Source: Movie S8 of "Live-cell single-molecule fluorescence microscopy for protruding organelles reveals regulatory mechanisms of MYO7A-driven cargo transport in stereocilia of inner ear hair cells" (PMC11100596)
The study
The authors image single myosin molecules in stereocilia (F-actin protrusions) of live hair cells in cultured mouse vestibular epithelia, using a dual-view light-sheet microscope, and test how dimerization or attachment to the plasma membrane or F-actin affects their behaviour.

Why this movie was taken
It examines MYO10-MD, a MYO10 fragment without tail or coiled-coil, as a comparison for MYO7A. A P2 hair cell expresses HaloTag-MYO10-MD, sparsely labelled with 0.3 nM JFX554 ligand. If S8, a membrane-anchor protein is co-expressed but the linking drug AP21987 is absent; S9 adds the drug; S11 uses it to link the motor to F-actin instead. Single panel, apparently inverted greyscale (fluorescence dark). Single plane every 100 ms, 0.0 to 19.9 s, at 37 °C. Scale bar 5 µm.

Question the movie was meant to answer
How do individual MYO10-MD molecules behave in stereocilia over time under this condition?

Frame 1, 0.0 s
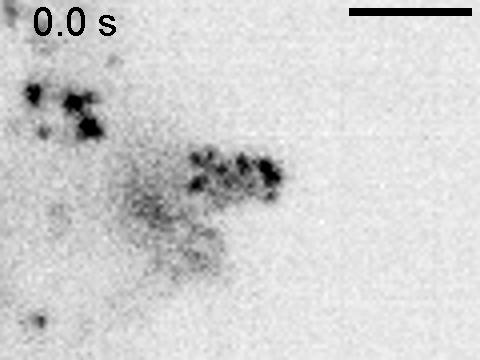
The projection reaching out from the hair cell is probably part of its hair bundle: stereocilia packed with parallel F-actin, their barbed ends at the tips. Myosins such as MYO7A and MYO10 walk toward barbed ends, and in other systems MYO10 works as a dimer, carrying cargo to filopodial tips. MYO10-MD keeps the motor but lacks the coiled-coil and tail, so it should be largely monomeric: it can bind actin and make a power stroke, but has no partner head to hold the filament between steps. The experiment asks whether such a motor can travel along stereocilia. This is most probably S8, in which the membrane anchor is present but not linked to the motor, making it the untethered baseline.

At the start, HaloTag-MYO10-MD is already inside the protrusions. JFX554 forms separate puncta along a stretch about 4 µm long, with the strongest cluster at its distal end, probably near stereocilia tips. That could reflect tipward accumulation, or several overlapping molecules. The weaker haze nearby probably combines freely diffusing motors, blurred within each exposure, with out-of-focus stereocilia or cell body. The intense clumps farther toward the cell side are too bright to assume single motors; aggregates or vesicles are possible. One frame cannot separate bound from moving molecules.

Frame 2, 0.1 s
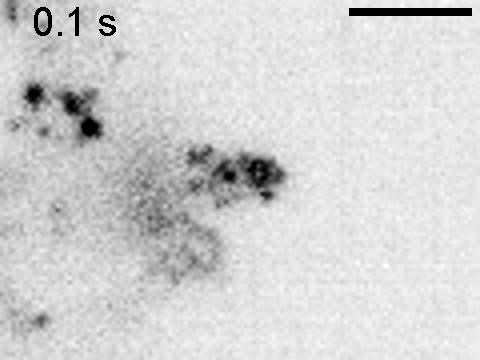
The MYO10-MD population inside the stereocilia reshuffles within a single 100 ms step, which suggests that some motors stay in one place only briefly. The JFX554 punctum at the proximal lower edge of the protrusion weakens by nearly half, a compact one stands out mid-shaft, and the distal cluster spreads into a broader, patchy group. The clumps on the cell side stay nearly in place, so drift of the tissue cannot explain this; their persistence fits the idea of aggregates or vesicles.

The mid-shaft punctum lies about 0.4 µm from the nearest clear earlier one. If that were one molecule, it would need about 4 µm/s, faster than the roughly 0.9 to 1.4 µm/s reported for smooth MYO10 runs in filopodia [PMC5077179]. More likely, motors are releasing F-actin, diffusing and rebinding elsewhere, as expected for single-headed myosin. Dye blinking or bleaching, or motors leaving the imaged plane, could also contribute. Two frames show no directed tipward run.

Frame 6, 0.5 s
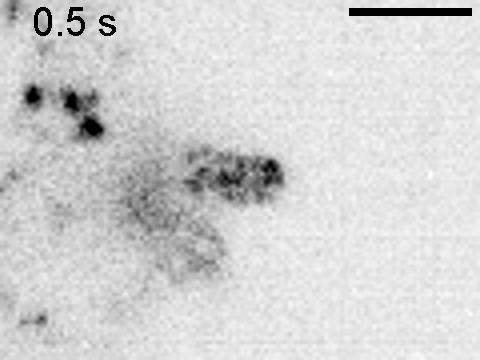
MYO10-MD keeps exchanging quickly within the stereocilia while its overall distribution holds. The JFX554 punctum at the proximal lower edge recovers its full strength at 0.2 s, then drops by more than half at 0.3 s without disappearing. This fits motors joining and leaving a site within a frame or two while others stay or replace them, though dye blinking would look similar. A looser group along the proximal upper edge lasts until 0.4 s and then weakens, so dwell times may vary, or several motors may replace one another there.

The distal end stays strongly labelled although its internal pattern changes in every frame. By 0.5 s the mid-shaft is more evenly filled, yet no punctum can be followed stepwise toward the tip. The distal enrichment therefore does not require long runs: repeated short binding, tip retention or overlapping stereocilia could each maintain it. At this density, short tipward movements could still be hidden. The cell-side clumps barely move, again arguing against tissue drift.

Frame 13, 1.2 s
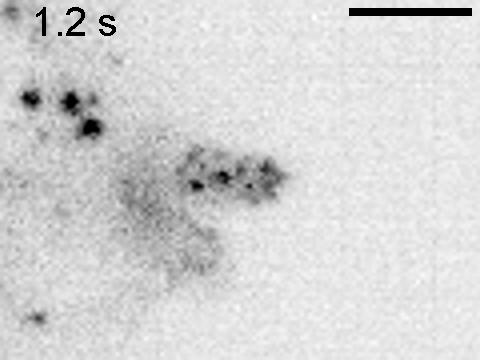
MYO10-MD now shows places of repeated or prolonged occupancy within its otherwise fast turnover. JFX554 signal persists at the proximal lower edge and at one mid-shaft position, fluctuating in strength but shifting by no more than about 0.2 µm over the 0.7 s; the mid-shaft spot is strongest at 1.1 s. A motor moving at 1 µm/s would have covered about 0.7 µm, so these signals are not sustained tipward walkers. Successive motors probably rebind the same patch of F-actin, or a few stay attached while others come and go.

At the tip, motors form a curved band around 0.8 to 1.0 s that has thinned by 1.2 s, leaving the two shaft spots among the clearest. Tip occupancy therefore also seems to turn over, probably through detachment, although bleaching or blinking could contribute. No inward flow of puncta from the tip is evident.

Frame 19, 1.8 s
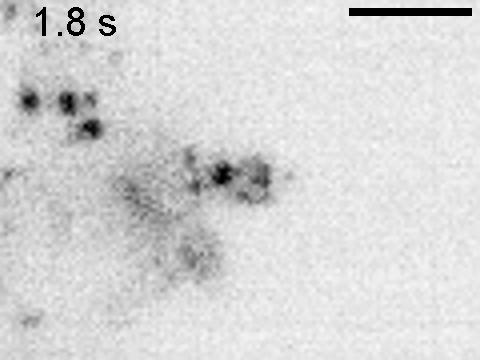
MYO10-MD keeps concentrating at the mid-shaft site while other positions turn over. JFX554 signal stays there in every frame, shifting by no more than about 0.2 µm, and at 1.8 s it is stronger and broader than a single compact punctum. Several motors are therefore probably overlapping, with new arrivals joining any that stay bound. The site could be a patch of accessible F-actin or, as a guess, the tip of a shorter stereocilium seen within the bundle, so "mid-shaft" may not be mid-shaft for every protrusion.

The proximal lower site instead spreads out, nearly empties at 1.5 s, recovers by 1.6 to 1.7 s and weakens again, consistent with repeated rebinding, though blinking could contribute. Distally, motors regroup from frame to frame. A faint outermost spot leaves the main distal group, shifting about 0.5 µm outward between 1.2 and 1.6 s, then stays put to 1.8 s. That is roughly 1.2 µm/s, so it could be one motor walking briefly to the tip of a longer stereocilium, or different motors binding there in turn. No punctum can be followed from shaft to tip, so local capture and release still explain most of the pattern.

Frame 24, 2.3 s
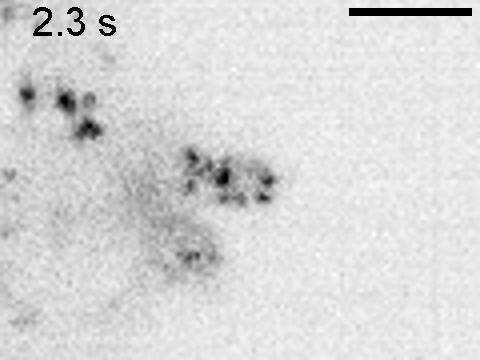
MYO10-MD now occupies more separate sites along the stereocilia, while the favoured mid-shaft site stays put. That site's JFX554 cluster is broad at 1.9 s, smaller at 2.0 s, uneven at 2.2 s and compact again at 2.3 s, with its centre barely moving. This supports several motors sharing one place and exchanging there, rather than one motor walking.

Beside it, motors appear along the lower edge as a clear punctum at 2.1 s. The signal lies about 0.5 µm toward the base at 2.2 s and becomes two weaker spots by 2.3 s. As one molecule, it would be moving at roughly 5 µm/s away from the tip, the wrong direction and too fast for walking; diffusion and rebinding, or different motors binding in turn, are more likely.

Occupancy also rises at the proximal upper edge at 2.2 to 2.3 s, while distal motors resolve into two puncta and the faint outermost spot disappears. Local binding still explains this better than sustained tipward transport.

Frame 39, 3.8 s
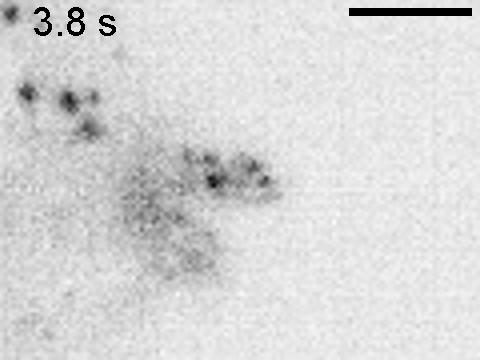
MYO10-MD keeps rebinding around the middle of the protrusion, but over a wider zone than before. Between 2.6 and 3.0 s, JFX554 puncta merge into an oblique band from the proximal upper edge to the mid-shaft. This resolves into two neighbouring spots by 3.3 s and a single compact one by 3.6 s, so motors there probably detach faster than new ones bind. By 3.8 s the strongest spot lies about 0.4 µm nearer the base, while the cell-side clumps do not follow. That weakens my guess of one fixed site at a short stereocilium's tip; several nearby binding places fit better.

Lower-edge motors come and go until 3.4 s, then are missing from 3.5 to 3.8 s. The distal pair persists to about 3.5 s before rearranging and weakening, with no visible shaft-to-tip run.

The haze nearer the cell flickers but stays about level, as does the neighbouring hazy patch, while the clumps dim slowly. Nothing here shows that motors leaving the puncta add to a free pool; bleaching is the simpler reason for the dimming clumps.

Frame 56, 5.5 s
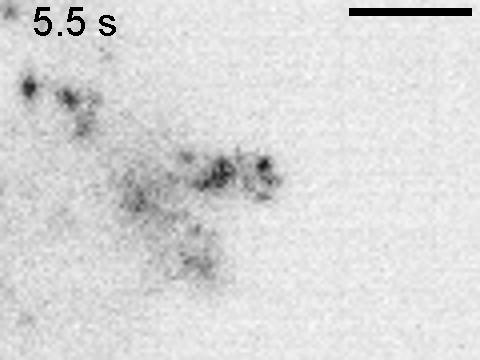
MYO10-MD keeps rebinding in two favoured zones of the protrusion, around mid-shaft and near the distal end, without visibly moving from one to the other. The mid-shaft JFX554 signal lies within about 0.2 µm of the same place at 3.8, 4.1 and 4.6 s, though its shape changes. A steady 1 µm/s walker would have moved about 0.8 µm, so motors there are probably held or replaced locally. By 5.2 to 5.5 s they spread over an oblique patch, again suggesting several neighbouring binding places.

Distal motors turn over more visibly: they form a band at 4.1 s, thin at 4.4 to 4.6 s, gather again at 4.9 s and make a strong punctum by 5.5 s. That tip signal can recover suggests continuing supply, probably by diffusion and rebinding, although dye blinking could contribute.

The haze nearer the cell flickers from frame to frame but is on average about 15% stronger after 4.3 s, while the clumps keep dimming. More unbound motors in the cell apex could explain this, as could a small change of focus.

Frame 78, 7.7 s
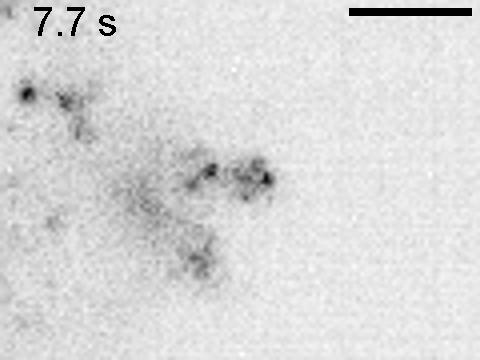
MYO10-MD passes through a spell of sparser occupancy and then refills the distal zone, showing again that its binding is reversible. From 5.9 to 6.6 s the distal JFX554 cluster breaks into weaker spots and loses about a third of its signal. The mid-shaft is less orderly: motors scatter at 5.9 s, gather briefly at 6.0 to 6.2 s and again at 6.5 s, and by 7.3 s form compact neighbouring puncta. The distal group has recovered by then, so its earlier loss was not simply irreversible bleaching. Haze near the cell peaks at 5.9 s as the puncta weaken, which might reflect more unbound motors, though a focus change could also contribute.

At the tip, a punctum stays within about 0.1 to 0.2 µm from 7.0 to 7.7 s, consistent with retention or repeated rebinding there. Of the two mid-shaft puncta at 7.3 s, the one nearer the tip fades by 7.7 s and the one nearer the base remains. That is the opposite of barbed-end walking and needs no movement at all. A far cell-side clump also shifts slightly, so small tissue movement may contribute. No shaft-to-tip run is visible.

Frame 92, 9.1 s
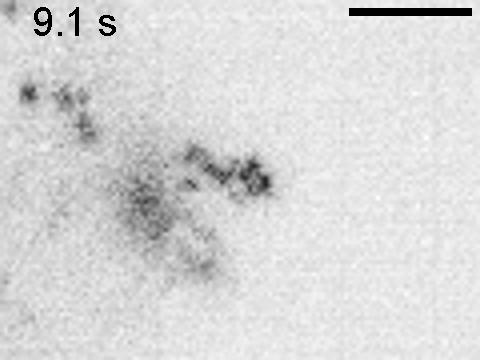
MYO10-MD holds its distal zone more firmly than before while turning over along the shaft. A strong distal JFX554 cluster forms by 7.9 s and stays within about 0.3 µm until 8.9 s, then splits into several spots by 9.1 s. Its changing shape suggests several overlapping motors held or replaced locally. A fainter spot about 0.7 µm farther out, visible from 8.2 to 8.9 s, means the strong cluster may not mark the end of the longest stereocilium, as I had assumed.

Nearer the base, the mid-shaft group scatters and motors occupy the proximal upper edge from 8.2 to 8.6 s, barely moving. A mid-shaft punctum at 8.9 s lies about 0.9 µm tipward; as one molecule it would need some 3 µm/s, so separate binding is likelier than walking. By 9.1 s motors fill an oblique band there.

The haze near the cell strengthens as the neighbouring hazy patch weakens, perhaps through redistribution of unbound motors or a focus change.

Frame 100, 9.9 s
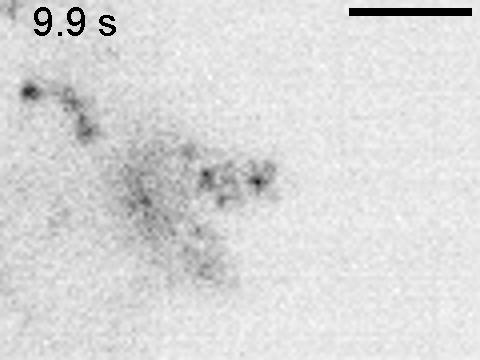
MYO10-MD empties the middle of the protrusion and then rebinds there, while its distal zone stays occupied but shrinks. The oblique mid-shaft band breaks up from 9.2 s and is faint by 9.5 s. Motors then mark the proximal upper edge briefly at 9.6 s, and a compact mid-shaft punctum is back by 9.9 s. A small lower-edge spot lasts from 9.1 to 9.4 s within about 0.2 µm, too little for a 1 µm/s walker. The distal JFX554 cluster also barely moves as it narrows to one main punctum, probably because several overlapping motors detach or bleach.

The haze near the cell dips at 9.4 to 9.5 s, rises at 9.6 to 9.8 s, then spreads again. It is strong at 9.2 s beside bright puncta and weak at 9.5 s with a sparse shaft, so my earlier suggestion that haze rises as motors unbind is not supported. The neighbouring patch shows a ring at 9.4 and 9.8 s. The same outline, about 1.7 µm across, has been present since the first seconds, so it is a lasting structure rather than a passing molecule: perhaps the profile of another protrusion lined by motors, or a stationary source out of focus.

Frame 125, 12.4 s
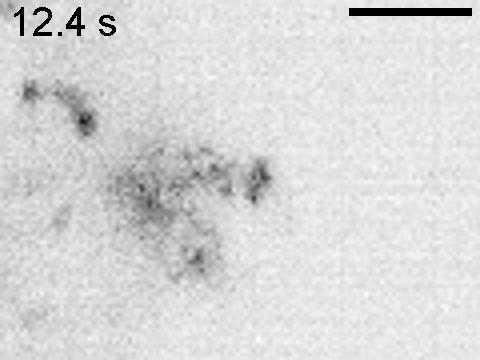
MYO10-MD loses its focused mid-shaft occupancy and spreads along the protrusion, while the distal zone again empties partly and refills. Mid-shaft puncta stay within about 0.3 µm from 9.9 to 11.6 s, so a 1 µm/s walker cannot account for this signal. They then give way to a chain of weaker spots by 12.0 s, probably as motors detach and others bind along neighbouring F-actin. The distal JFX554 cluster is strong at 10.3 s, weaker at 10.7 and 11.6 s, and by 12.4 s a band about 1.6 µm long running across the shaft axis. Such a band would fit motors held near several adjacent stereocilia tips, though the stereocilia cannot be resolved here.

In the neighbouring hazy patch, a spot sharpens by 12.0 to 12.4 s, perhaps bound motors in another stereocilium nearer focus. The far cell-side clump dims as the nearer one brightens and shifts about 0.3 µm, so the clumps are less fixed than I described; motor exchange or slight tilt could explain this.

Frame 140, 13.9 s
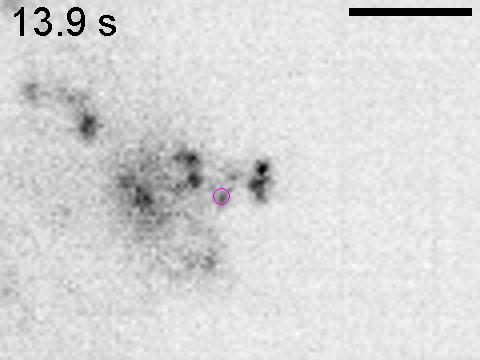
MYO10-MD now makes the first clear candidate for tipward walking. A JFX554 punctum, ringed on the movie as a tracked molecule, appears between shaft and tip at 12.7 s. It advances about 0.5 µm between 12.9 and 13.2 s and has covered 1.1 µm by 13.5 s, by when it has joined the distal cluster, which is denser there. That is about 1.4 µm/s toward the barbed ends, matching smooth runs of full-length MYO10 in filopodia [PMC5077179], though diffusion or dense overlapping signals could mimic it. My earlier view that capture and release explain the pattern was too strong; short runs may also supply the tip.

An unlinked single-headed motor should not readily do this. Two MYO10-MD molecules may briefly work together, or something in the stereocilium may hold one near the filament between strokes; both are guesses. In filopodia, MYO10 lacking its coiled-coil but keeping its tail still moved directionally [PMC5077179], so pairing through the coiled-coil is not the only route.

By 13.9 s motors have rebound as two compact clusters on the proximal shaft, and the distal group resolves into two. A newly ringed faint punctum sits at the lower edge, too far off-axis to be an obvious continuation.

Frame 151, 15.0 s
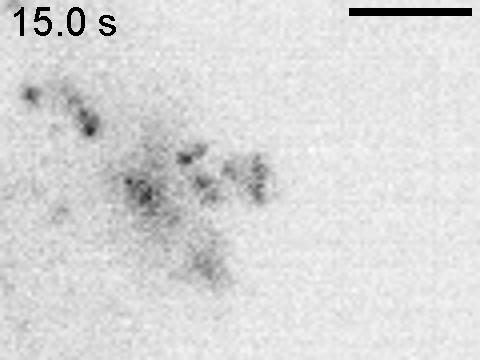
A MYO10-MD molecule now makes a second, slower candidate run toward the tip, which strengthens the case that some of these motors can travel along F-actin. The ringed lower-edge punctum moves about 0.7 µm between 13.9 and 14.7 s, roughly 0.9 µm/s, mostly straight toward the distal cluster, with brief pauses. A faint neighbouring spot and the cluster itself do not advance with it, so tissue drift is an unlikely cause. The JFX554 punctum is clearest until 14.1 s but still stands above its surroundings until about 14.6 s, by when it has advanced about 0.6 µm; after that the ring is almost empty. Its track ends short of the distal cluster, so detachment, bleaching or loss of focus could have stopped it, and tip arrival is not shown.

Two selected tracks suggest that runs by an unlinked motor are possible but uncommon.

Elsewhere, proximal motors thin out at 14.3 s and rebind as separate groups by 14.6 to 15.0 s, while the distal cluster weakens into a diffuse band, so local exchange continues alongside any walking.

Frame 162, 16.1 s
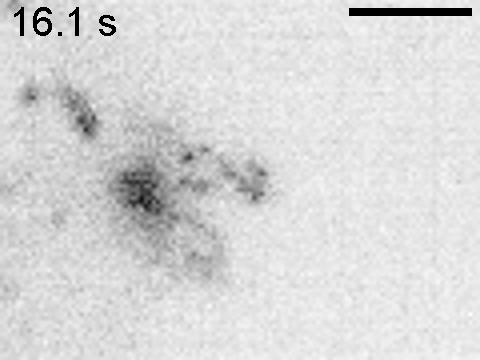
MYO10-MD returns to local binding and release, with no third tipward run to add to the two earlier candidates. Motors at the proximal upper edge stretch into a short chain at 15.4 s, blur by 15.9 s and are compact again at 16.1 s, within about 0.2 µm of where they began. The lower-edge group thins at 15.4 s, sharpens into two puncta at 15.6 s, and fades by 16.1 s. A smaller JFX554 spot between shaft and tip recurs without advancing detectably from 15.2 to 15.7 s, when a 1 µm/s walker would cover 0.5 µm. Motors capable of walking may therefore still spend much of their time held or exchanging locally.

The distal zone stays occupied, contracting toward its lower part at 15.9 s and loosening by 16.1 s, which fits retention with turnover.

The haze near the cell is strongest at 16.1 s as shaft puncta weaken, but it was also strong beside bright puncta at 15.6 s, so it still gives no reliable measure of unbound motors.

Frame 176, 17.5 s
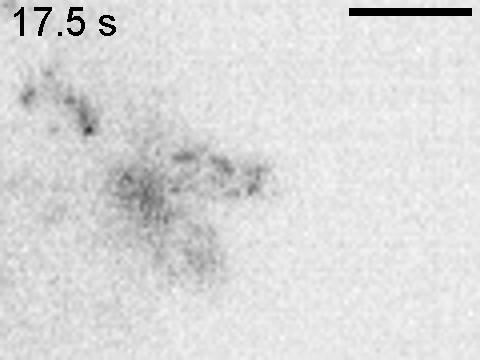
MYO10-MD keeps binding at a few preferred places along the protrusion, and still no new tipward run is evident. A compact JFX554 punctum on the lower side of the shaft is clear at 16.3 and 16.6 s, almost lost at 16.8 s, and strong again at 17.0 s within about 0.25 µm of the same place. A 1 µm/s walker would have covered 0.7 µm, so a motor probably rebound there or its dye blinked. By 17.5 s it has faded. Motors also outline the upper edge and, from 17.0 to 17.5 s, form an oblique streak nearer the tip that does not advance, perhaps several bound along one stereocilium.

The distal zone gains a brief dense cluster at 17.3 s that loosens by 17.5 s, again showing retention with exchange.

The haze near the cell weakens unevenly after 16.3 s without matching gains in the shaft puncta. Unbound motors may have moved or bleached, but a far cell-side clump also sharpens, so a small focus change is equally possible.

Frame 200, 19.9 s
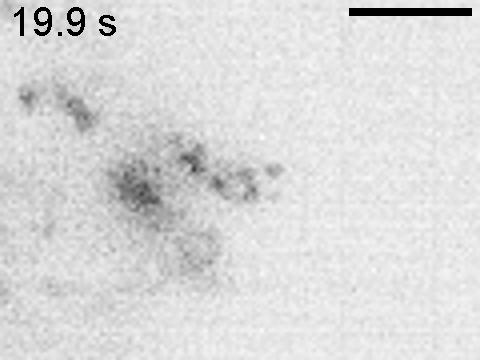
MYO10-MD ends the movie as it began, binding and releasing in several zones along the stereocilia. The middle of the protrusion loses its JFX554 cluster by 18.7 s. Motors then form a dense cluster nearer the tip at 19.1 s, which opens into a loose loop of spots by 19.5 to 19.9 s, probably several molecules on neighbouring stereocilia. Over the same time, motors gather again at the proximal upper edge.

Near the tip there may be one more run, this time without a ring. A spot on the upper side of the distal zone shifts about 0.8 µm farther out between 18.2 and 19.2 s, close to 0.8 µm/s, and then holds within about 0.3 µm to 19.9 s. One motor may have walked to the tip of a longer stereocilium and been retained. Different motors binding in turn could look the same, because signal also remains at the starting place until 18.7 s.

The protrusion now carries about a third of its initial signal, so bleaching has removed many labelled motors, yet new puncta still form. Overall, local exchange dominates, with a few candidate runs that suggest some unlinked motors may walk briefly.

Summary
MYO10-MD keeps a myosin motor domain but lacks the coiled-coil that would pair two heads, so it should bind F-actin, release it and diffuse on. The movie mostly fits that cycle. Motors already occupy the protrusion, probably part of the hair bundle, at 0.0 s, and their pattern changes within 0.1 s, although favoured sites persist. From 0.5 to 5.5 s they repeatedly occupy a mid-shaft zone, where several molecules probably overlap; its centre shifts about 0.5 µm toward the base by 5 s and later disperses. The distal zone thins by 6.6 s, refills to a peak near 9.0 s and then weakens, as expected from retention with turnover.

Two ringed puncta move toward the tip, at about 1.4 µm/s (12.7–13.5 s) and 0.9 µm/s (13.9–14.7 s). Two fainter outward shifts near the tip, at 1.2–1.6 s and 18.2–19.2 s, carry no ring and may be further short runs or binding in turn. By 19.9 s the protrusion has lost nearly two thirds of its signal and the distal zone nearly three quarters. Bleaching probably explains much of this, since stably bound HaloTag-actin in a companion movie loses almost half its signal over a similar number of exposures.

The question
The movie is most probably S8, the untethered condition. Here MYO10-MD mostly shows brief or recurrent local binding, with changing clusters at mid-shaft and near the tip (0.0, 1.8, 7.7 and 19.9 s). Frames one second apart resemble each other less than for HaloTag-actin (correlation about 0.4 against 0.7) but more than for unfused HaloTag (0.15). That fits binding with turnover, although labelling density differs between the movies. The two ringed runs suggest that a small number of unlinked motors can travel briefly; the second fades by about 14.6 s, and its arrival at the tip is not shown.

Labelling is too dense to follow most molecules. Linking puncta from frame to frame gives apparent shifts toward the base about as often as toward the tip, so dwell times and run frequency remain unmeasured. In the companion movie that is probably the membrane-anchored condition (S9), three ringed runs last longer (about 1.6 s) at 0.5 to 0.8 µm/s. So few selected tracks cannot establish what tethering changes.

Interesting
1. The haze near the cell ends about as strong as it was soon after the start, with a peak around 16 s, while the protrusion and the cell-side clumps each lose about 60% or more. The haze may be fed by unbleached motors diffusing in from the cell body. Confidence is low to moderate, because focus or tilt could change it. Bleaching each region separately while imaging in three dimensions would test this.

2. Motors favour a mid-shaft zone, but its centre moves about 0.5 µm toward the base by 5 s and nearly 1 µm by 11 s, while the proximal upper-edge site moves little. That makes one fixed stereocilium tip unlikely; several accessible F-actin patches, or slow tilt of the bundle, fit better. Sparser labelling with a stereocilia membrane or actin marker, plus a tip marker such as EPS8, would separate these.

3. A faint spot recurs beyond the main distal cluster (1.3–2.1 s, 8.1–8.9 s and 18.9–19.9 s), perhaps where motors are retained at a longer stereocilium's tip; in the first and last cases it seems to arrive by moving outward. Confidence is moderate for recurrence, low for cause. The same tip marker, and comparison with a motor-dead mutant, would test whether arrival and retention need motor activity.

